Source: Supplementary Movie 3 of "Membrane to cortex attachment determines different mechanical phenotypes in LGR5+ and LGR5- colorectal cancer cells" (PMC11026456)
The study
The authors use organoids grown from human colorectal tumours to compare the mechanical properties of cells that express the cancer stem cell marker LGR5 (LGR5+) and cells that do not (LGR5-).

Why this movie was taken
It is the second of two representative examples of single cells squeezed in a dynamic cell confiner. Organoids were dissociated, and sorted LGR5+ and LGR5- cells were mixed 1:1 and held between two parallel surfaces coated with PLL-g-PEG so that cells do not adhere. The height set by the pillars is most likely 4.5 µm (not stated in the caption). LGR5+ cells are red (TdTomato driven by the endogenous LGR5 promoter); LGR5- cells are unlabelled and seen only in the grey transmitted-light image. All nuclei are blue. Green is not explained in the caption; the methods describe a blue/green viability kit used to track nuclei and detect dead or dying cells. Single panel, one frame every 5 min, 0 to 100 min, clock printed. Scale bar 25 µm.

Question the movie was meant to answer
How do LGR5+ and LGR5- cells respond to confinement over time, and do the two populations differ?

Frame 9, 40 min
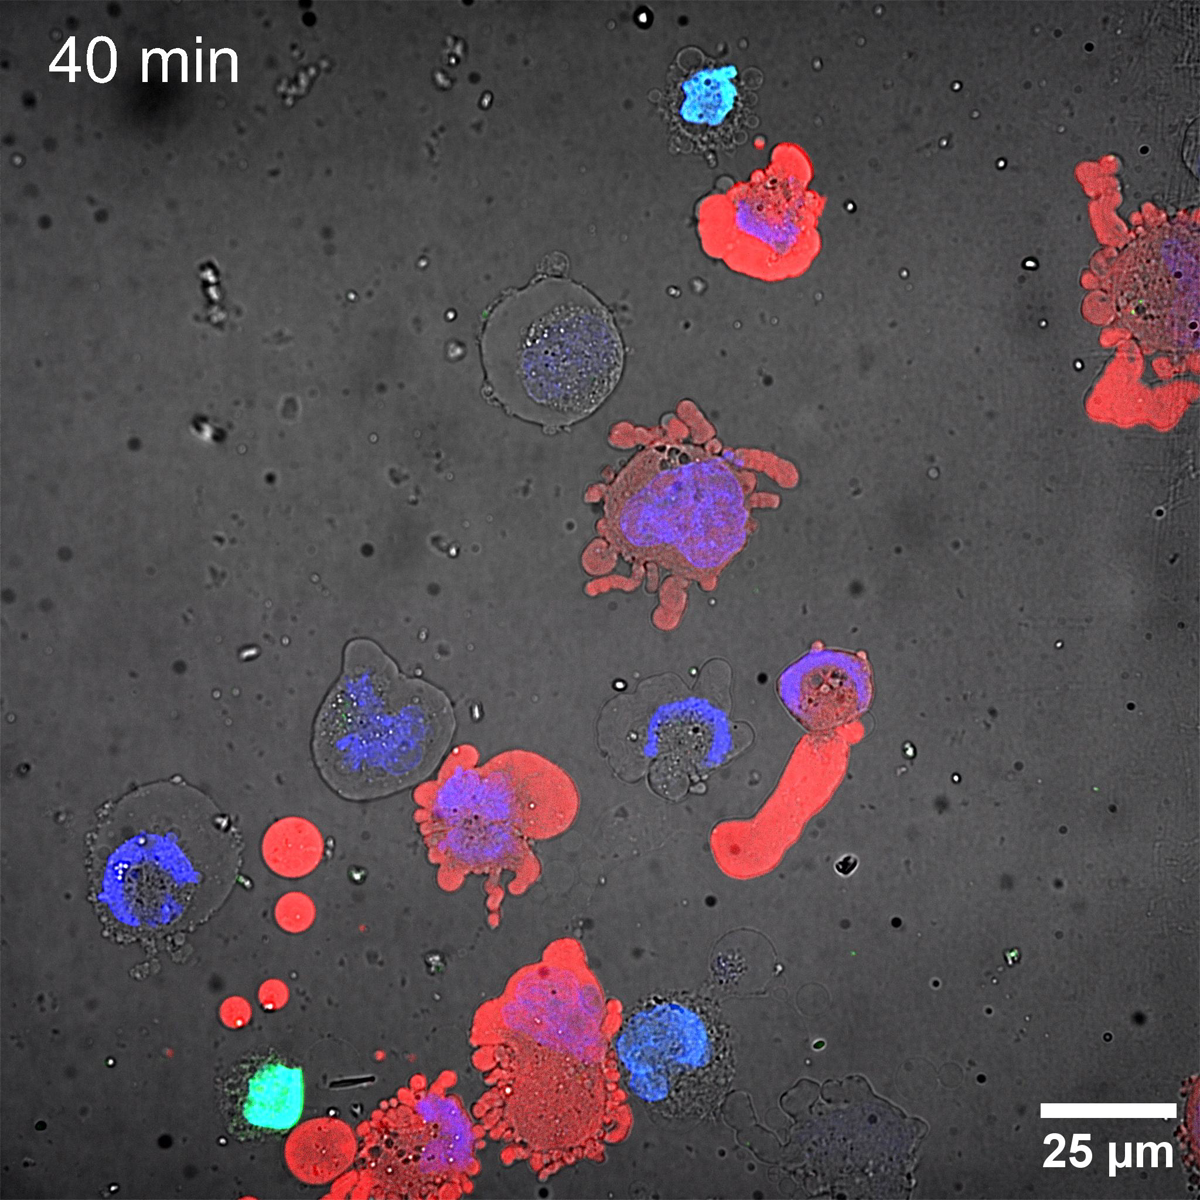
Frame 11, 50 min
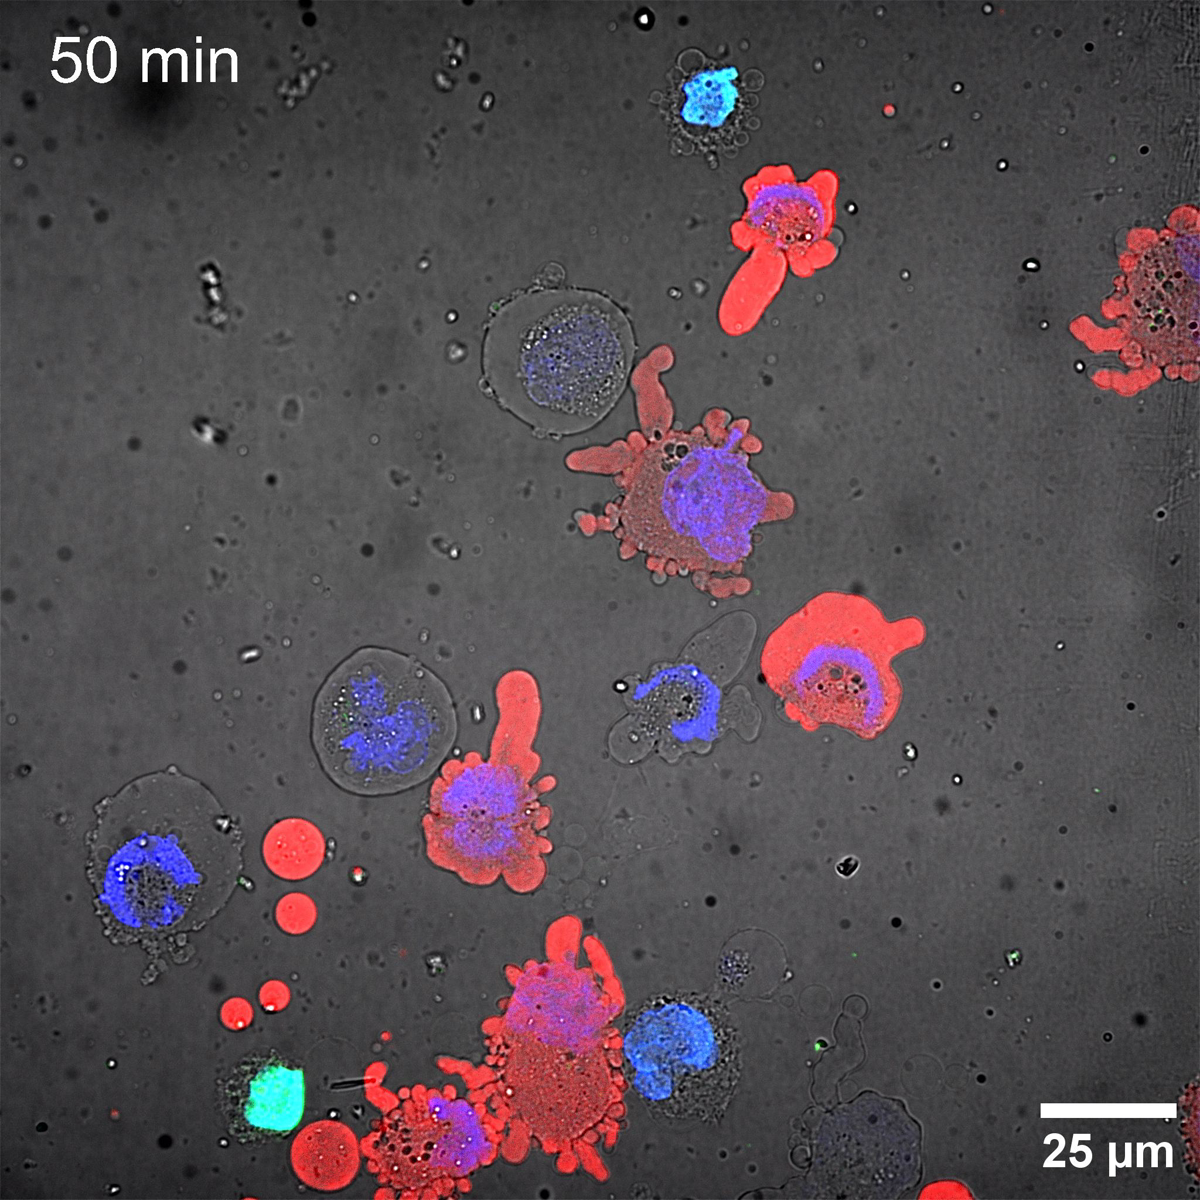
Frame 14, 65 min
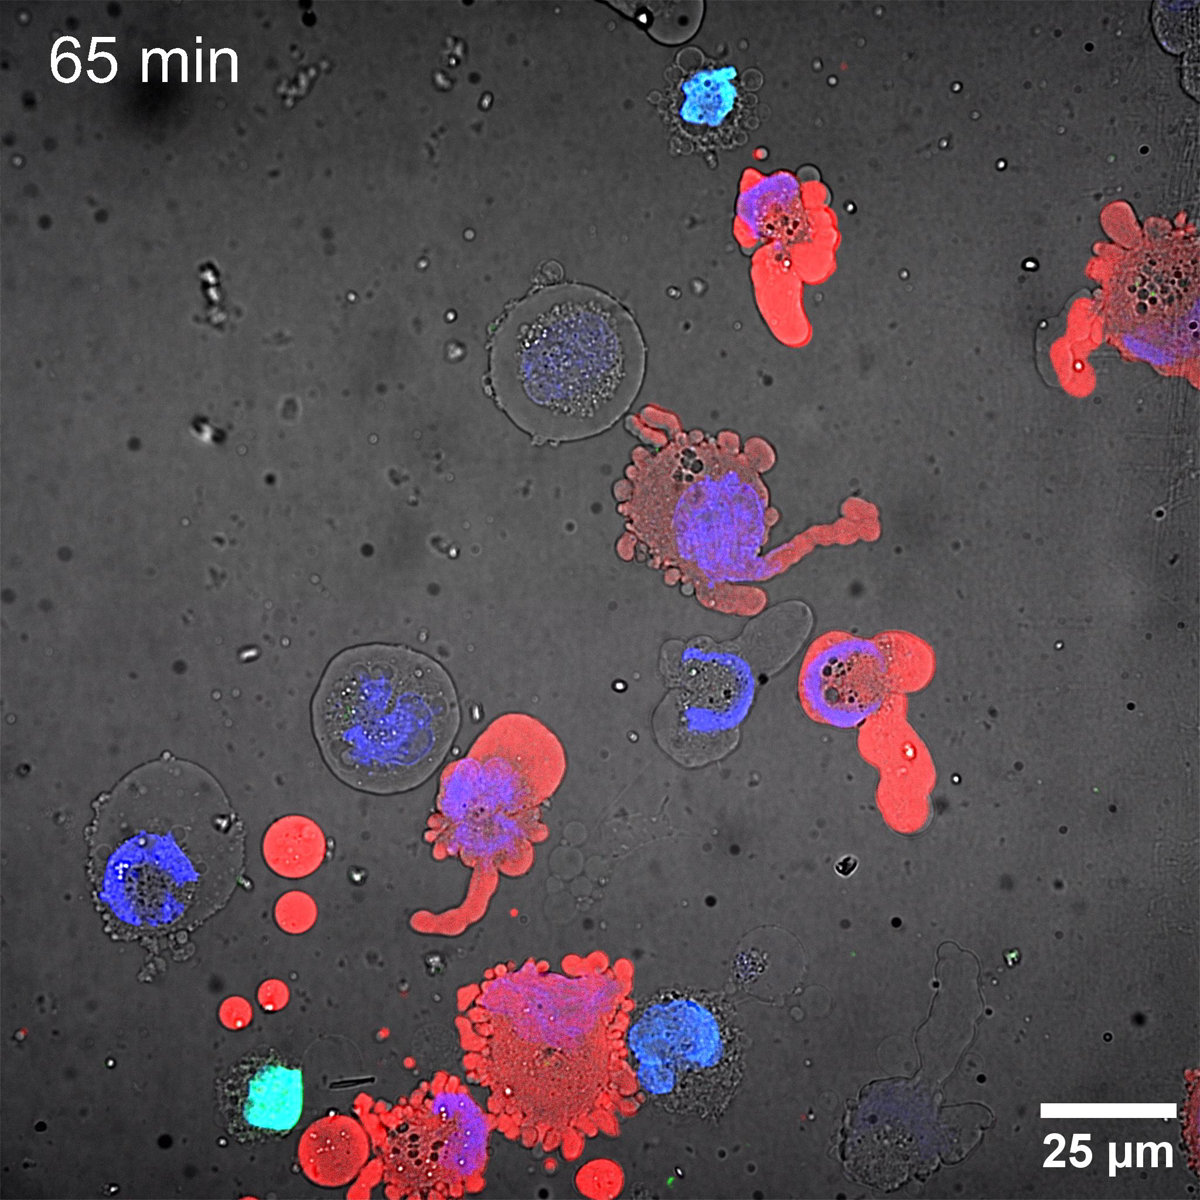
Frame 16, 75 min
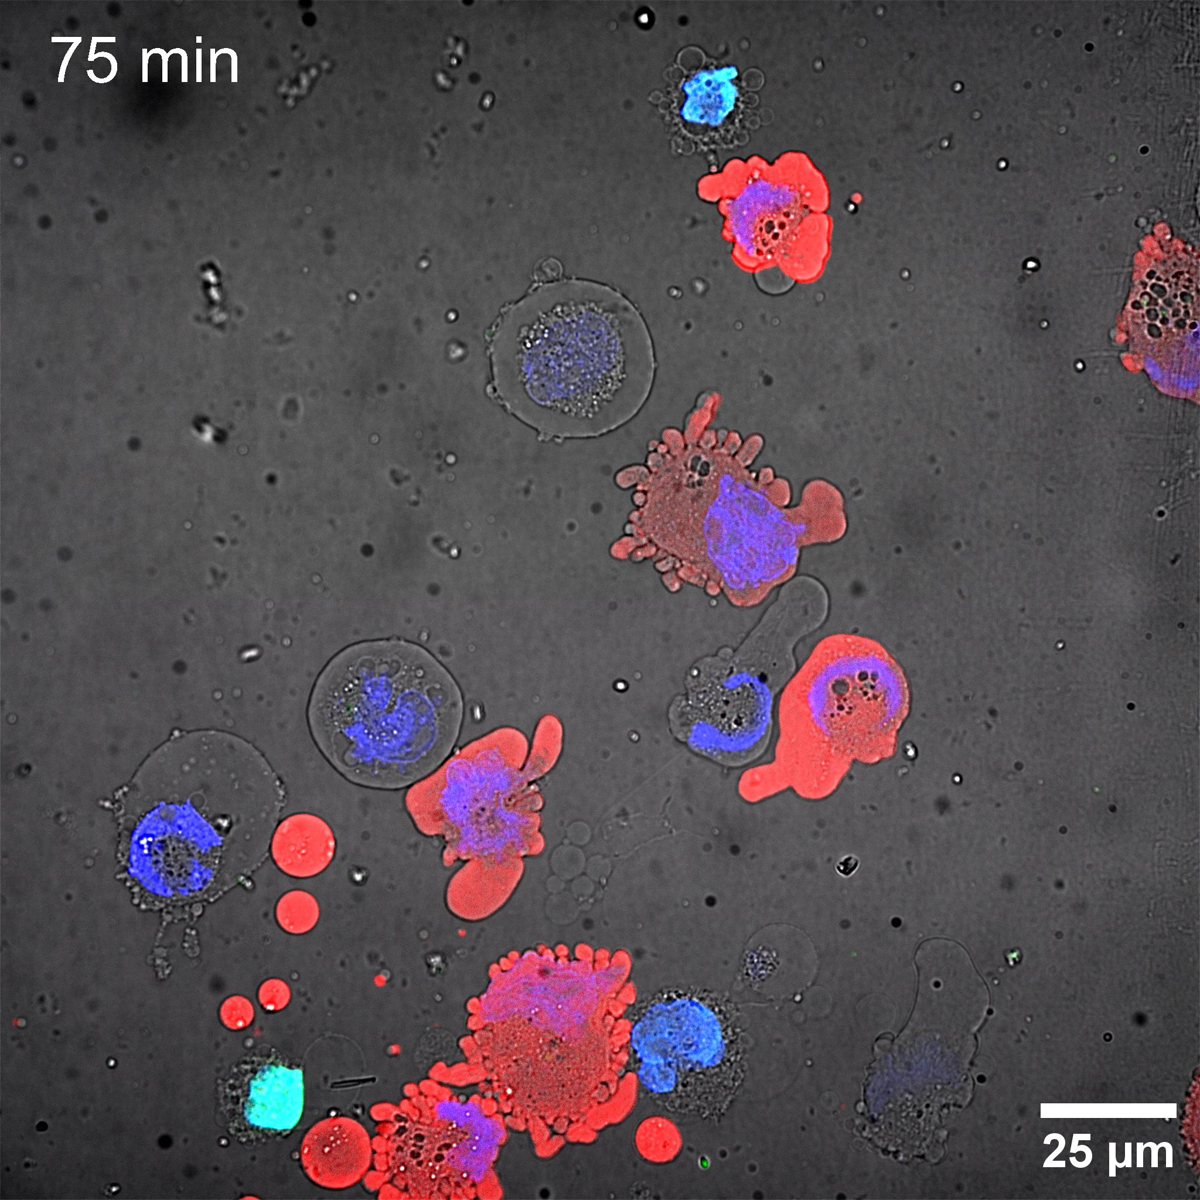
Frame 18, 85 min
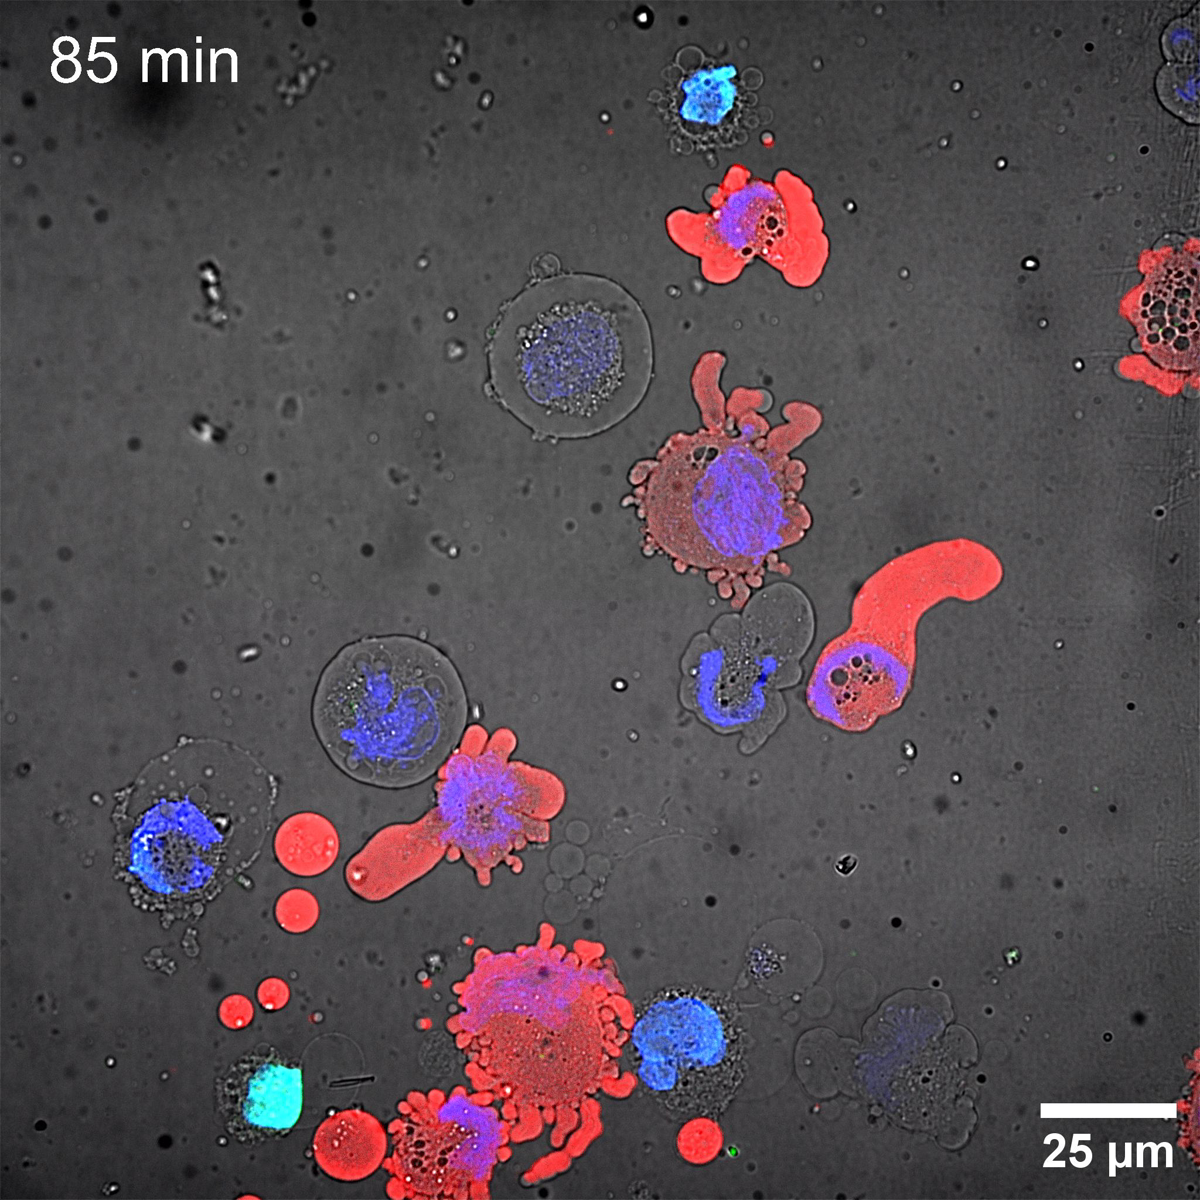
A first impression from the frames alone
Large TdTomato-excluding vacuoles build up in cells that keep blebbing. Seen: few clear vacuoles stand out early, but round ones that exclude TdTomato are prominent from about 40-55 min and enlarge to 100 min. They cluster in the granular region, often in the nuclear concavity. In the ring-nucleus cell, small bright vesicles lie at this site early, and dark vacuoles replace them by 50 min. The quiet round LGR5- cells show no comparable vacuoles. Inference: repeated bleb retraction could drive membrane and fluid uptake, or confinement could cause endosomes or lysosomes to swell. The link with blebbing in both populations favours uptake coupled to surface turnover over an LGR5-specific effect.

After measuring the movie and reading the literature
Clear vacuoles swell in some squeezed tumour cells
Some colorectal tumour cells squeezed between two plates build up clear, micrometre-sized vacuoles within about an hour, but most of the blebbing cells measured did not, so blebbing alone does not account for them.

The decisive tests (a fluid tracer, an organelle reporter, bleb inhibition, and unconfined cells under equal light) cannot be run on these files, so the cause is untested.

Human colorectal tumour cells held under a low ceiling without adhesion bleb vigorously. In the main movie 3 of 5 measured LGR5+ cells also build up clear round vacuoles that exclude TdTomato. In the ring-nucleus cell the largest grows from 1.2 um at 30 min to 3.5 um at 100 min and total area from about 2 to 16 um2. The edge cell rises from at most 3 um2 before 45 min to about 20 um2; the uppermost changes later and less. The central cell already has vacuoles at 0 min and its trace is unclear.

One part fails. Cell-edge contrast reverses from bright to dark over the first 40 min, just when bright vesicles seem to give way to dark vacuoles. That exchange may be focus. Enlargement continues in fluorescence after the reversal.

Blebbing is not sufficient. Of 10 blebbing LGR5+ cells measured across three movies, 3 show clear vacuole growth, 1 is unclear and 6 show none, including all four followed in Movie 5; two last-frame detections there were judged false from the overlay. Whether blebbing is necessary is less certain. One round, bleb-free linker-expressing cell in Movie 11 goes from 3 vacuoles to 20, and 4 to 39 um2, in 40 min. But it loses red signal while cyan spreads and may be dying. A rounded red cell in Movie 2 agrees by eye, but the detector did not confirm it. On the other side, every clear grower in the main movie blebs, and 0 of 2 quiet cells there grow, as the first reader said. Uptake through blebs is therefore unsupported, not excluded. An unlabelled Movie 11 cell has large vacuoles, so LGR5 is not required in that cell.

The best reading is swelling of internal compartments in a subset of stressed cells. Compression, detachment, light, dye and medium cannot be separated.

The source paper scores blebbing, death and migration; the text, Figs 2 and 5, and supplement text examined do not mention vacuoles. Supplementary confinement panels were not opened. The nearest opened result is the giant vacuole of detached, actin-disrupted epithelial cells, which takes hours; drugs and disturbed endolysosomal traffic also vacuolate cells, and crowding triggers macropinocytosis. What is left is a new setting for a familiar response, of modest interest.

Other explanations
1) Uptake coupled to bleb retraction (first reader), about 18%. For: all 3 clear growers in the main movie bleb; 0 of 2 quiet cells there grow. Against: 6 of 10 measured blebbing cells do not grow vacuoles; 1 bleb-free cell does. Not excluded as a contributor or in permissive cells.
2) Macropinocytosis or inward membrane folding from detachment or excess surface rather than blebs, about 14%. For: known in detached or crowded cells. Against: no uptake event resolved at 5 min; no tracer.
3) Existing vesicles coming into focus or flattening into view, about 10% as the whole explanation. For: edge contrast reverses in the main movie; vesicles lie at the site at 0 min; the central cell has vacuoles at 0 min. Against: enlargement to 3.5 um after the reversal and loss of red ratio to about 0. Probably explains the bright-to-dark exchange.
4) Early death or damage from light, dye or chamber, about 8%; more plausible for the Movie 11 round cell. Against in the main movie: vacuolated cells keep blebbing and keep TdTomato to 100 min.
5) LGR5-specific effect: not supported, since one unlabelled Movie 11 cell has large vacuoles, but too few cells were counted to compare populations.

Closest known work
Nearest opened: PMC11542918 (passages): matrix-detached mammary epithelial cells with actin disrupted form large vacuoles by a macropinocytosis-like process, which fuse into a giant one. Same: non-adherent cells, micrometre vacuoles that coalesce. Differs: needs actin disruption, takes hours, no confinement. What is left as new: growth within 30-100 min under planar confinement with no vacuolating drug described, cause untested.
PMC13364714 (opened at passages): confined leader-bleb cells keep the endocytic apparatus in the cell body, which fits vacuole position; no vacuole passage found.
Abstract or opening only: PMC12185762 (crowding triggers macropinocytosis in an intact epithelium); PMC4329815 (disturbed macropinosome trafficking, methuosis); PMC6347595 (silmitasertib vacuolizes colorectal cancer cells); PMC10803372 (rapid reversible vacuolation through PIKfyve inhibition); PMC9944300 (giant vacuoles as inverse blebs under pressure gradients in endothelium).
Nine searches returned no description of vacuole growth in single cells in a planar confiner; absence from these searches is not proof.

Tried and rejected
A loose hole detector was confused by gaps between blebs, so enclosed-basin criteria were used. These still give false holes in the central cell and in isolated Movie 5 frames (B 8 um2 and C 17 um2 at 100 min, A 6 um2 at 85), and do not confirm the Movie 2 round cell, which rests on images only. The cyan-minus-red measure of the Movie 11 round cell found only 1-5 holes, peaking at 7.8 um2 at 35 min and falling to 2 um2 at 70; the total-intensity measure matches the images and was preferred. The unlabelled Movie 11 cell was segmented in only 4 of 15 frames (1.25 um at 35 min, 2.1-2.9 um at 40-60). Two runs (24, 28) returned no output; the focus test was repeated in a check. 'Bright vesicles replaced by dark vacuoles' rejected as unproven. Correlation of vacuole volume with bleb area not attempted: too few complete cells. Movie 4 judged by eye only.

